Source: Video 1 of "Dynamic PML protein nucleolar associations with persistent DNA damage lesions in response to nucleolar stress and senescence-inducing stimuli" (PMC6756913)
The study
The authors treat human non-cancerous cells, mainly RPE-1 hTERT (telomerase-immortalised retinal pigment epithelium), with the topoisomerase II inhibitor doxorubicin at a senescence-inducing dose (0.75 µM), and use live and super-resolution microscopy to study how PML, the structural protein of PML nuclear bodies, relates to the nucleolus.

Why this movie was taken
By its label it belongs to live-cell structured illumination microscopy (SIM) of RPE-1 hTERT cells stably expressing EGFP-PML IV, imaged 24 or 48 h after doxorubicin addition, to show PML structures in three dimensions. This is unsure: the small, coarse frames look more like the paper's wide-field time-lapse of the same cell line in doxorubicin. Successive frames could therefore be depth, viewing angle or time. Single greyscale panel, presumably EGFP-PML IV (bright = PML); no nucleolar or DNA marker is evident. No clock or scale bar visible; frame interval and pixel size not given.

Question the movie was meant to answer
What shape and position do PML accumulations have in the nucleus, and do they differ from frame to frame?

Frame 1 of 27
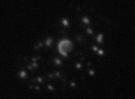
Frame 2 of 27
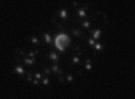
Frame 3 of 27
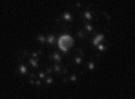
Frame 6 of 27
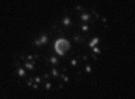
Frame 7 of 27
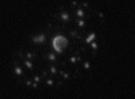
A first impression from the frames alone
One PML shell changes from a lopsided arc into a narrower, nearly even ring without visibly taking in another body. Seen: PML forms a thick arc on the left and lower rim in frames 1-8. The weak side fills from about frame 9, and frames 24 and 27 show an almost uniform ring around a darker core. The earlier notes put the narrowing at about 15% and total signal within about a tenth of its average. No separate body visibly joins. Known: PML can cap or enclose nucleoli after topoisomerase poisoning. Inference: PML already on the surface may spread and close around a core that shrinks or is pinched off, so closure would not need recruitment. A bowl turning end-on remains a serious rival. If closure is real, a self-associating scaffold can redistribute laterally on its substrate, which the background does not explain.

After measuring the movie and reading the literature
A PML cap becomes an even ring
In one doxorubicin-treated human nucleus, a lopsided PML cap becomes a smaller, nearly even ring over about two hours without a measurable net gain of PML signal; the paper already shows this very cell as a cap becoming a circle, and this movie alone cannot tell true closure from a shrinking bowl turned end-on.

This is one shell in one cell, filmed in one channel without depth. The decisive tests for closure (z-stacks), a shrinking core (a nucleolar marker) and lateral spreading (FRAP) cannot be run on it.

PML coats nucleoli whose ribosomal RNA synthesis doxorubicin has stopped. The first reader saw such a coat change from a thick left-hand arc into a narrower, nearly even ring with nothing joining it, and proposed that PML already present spreads and closes.

The change in appearance is real. The weakest sector starts at 0.4-0.5 of the brightest and ends at about 0.9. The bright long axis shortens 11-19% at two thresholds, but not at a low one, and the signal-weighted radius shrinks only about 2%. Total signal changes by +0.5% with a fixed background and by -3 to -8% with a local one, so there is no net gain. The same kind of measurement shows a fourfold rise while a cap is being born in labelled Video 2. No body visibly enters, though two neighbours blur out and cannot be followed throughout.

Closure itself is undecided. In four of four late frames tested, an unchanged bowl that only turns fits poorly (rms 6.4-8.1). A closed even shell fits well in three of the four (3.9-4.3; 4.8 in frame 22). But the early bowl seen end-on and shrunk by about a fifth fits just as well in all four (3.8-4.1), and so, nearly, does a smaller cap seen end-on. The nucleus shows signs of tilting in mid-movie. I put closure at about 60%, mostly because circles in this system are hollow balloons around the nucleolus by SIM, and turning plus shrinkage at about 30%.

Lateral redistribution is untested. GFP-PML IV stays in nuclear bodies about six to eight minutes; if shells behave alike, balanced exchange would also keep the total flat over two hours.

The source paper already contains the event. Figure 4C prints this same cell as 'Cap -> circle (duration 2 h)', Fig. 5G draws the route, and the text calls it less frequent. A later paper by the group says bowls transform into balloons. The file is thus wide-field time-lapse, at about five minutes per frame as judged from labelled Video 9 (57 frames, 4.75 h), and not the SIM series its label suggests.

None of the five other movies opened shows a cap becoming a circle; one shows a fork closing into a ring, and its signal was not constant, across an apparent join. What is left as new is a signal budget and a modest narrowing in one cell. Interest is low.

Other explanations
1. A bowl turning end-on while shrinking or losing coverage (about 30%). For: end-on with smaller radius (rms 3.80-4.08), or end-on at the old radius with coverage reduced from 1.9 to about 1.0-1.2 rad (3.82-4.39), both fit 4 of 4 late frames; left of nucleus defocuses. Against: needs rotation and shape change together; authors classify this cell as a circle. Their statement that shapes are not one structure at different angles concerns balloons and funnels, not bowls.
2. Defocus alone (about 5%). For: frames 16-26 hazier. Against: frame 27 is sharp and even.
3. Net recruitment or fusion (about 4%). For: two neighbours are lost to blur; bleaching could mask gain. Against: signal -8% to +0.5%.
4. SIM z-series or turntable as the label implies (about 1%). Against: Fig. 4C identity, bodies moving independently.
5. Pinched-off nucleolar fragment: untestable without a marker; the paper reports enclosing of nucleolar material mainly from forks after washout.

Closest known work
PMC6756913 (source, opened): nearest; same cell, same transition named. Left as new: only the signal budget (no net gain) and the size change, in one cell.
PMC11466457 (opened, passages): same group, bowls 'transform into PML balloons, wrapping the whole nucleolus'; no signal budget in the passages read.
PMC2854101 (opened, passages): GFP-PML IV residence 337 s in mouse PML-positive cells, 7.6 min cited in human cells; nuclear bodies, not nucleolar shells.
PMC8198325, PMC8835755 (search abstracts only, not opened): PML bodies as exchanging liquid-like assemblies.

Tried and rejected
My first draft took the poor fit of a rigid bowl as evidence for closure. New fits show that end-on rotation plus shrinkage alone fits 4 of 4 late frames equally well, so closure was lowered from 80% to 60%. Exact constancy of signal (+0.5%) was softened to -8% to +0.5% after local-background tests. The R column printed for 'none' and 'cov' in a check is a placeholder; those fits held R at 6.49, coverage 1.86. Ring-plus-disk radius (6.4 to 4.7 px) is unstable when the disk term hits zero and is not used. Adaptive-threshold diameter shows no narrowing (14.7 to about 14.7), partly because its threshold follows brightness. First bowl fit crashed. Video 11 as a second constant-signal case failed: 13.5k falls to 10.8k then rises to 16-19k, across an apparent join. Sandbox folders other3-other5, which I did not open by the tool, were not used.

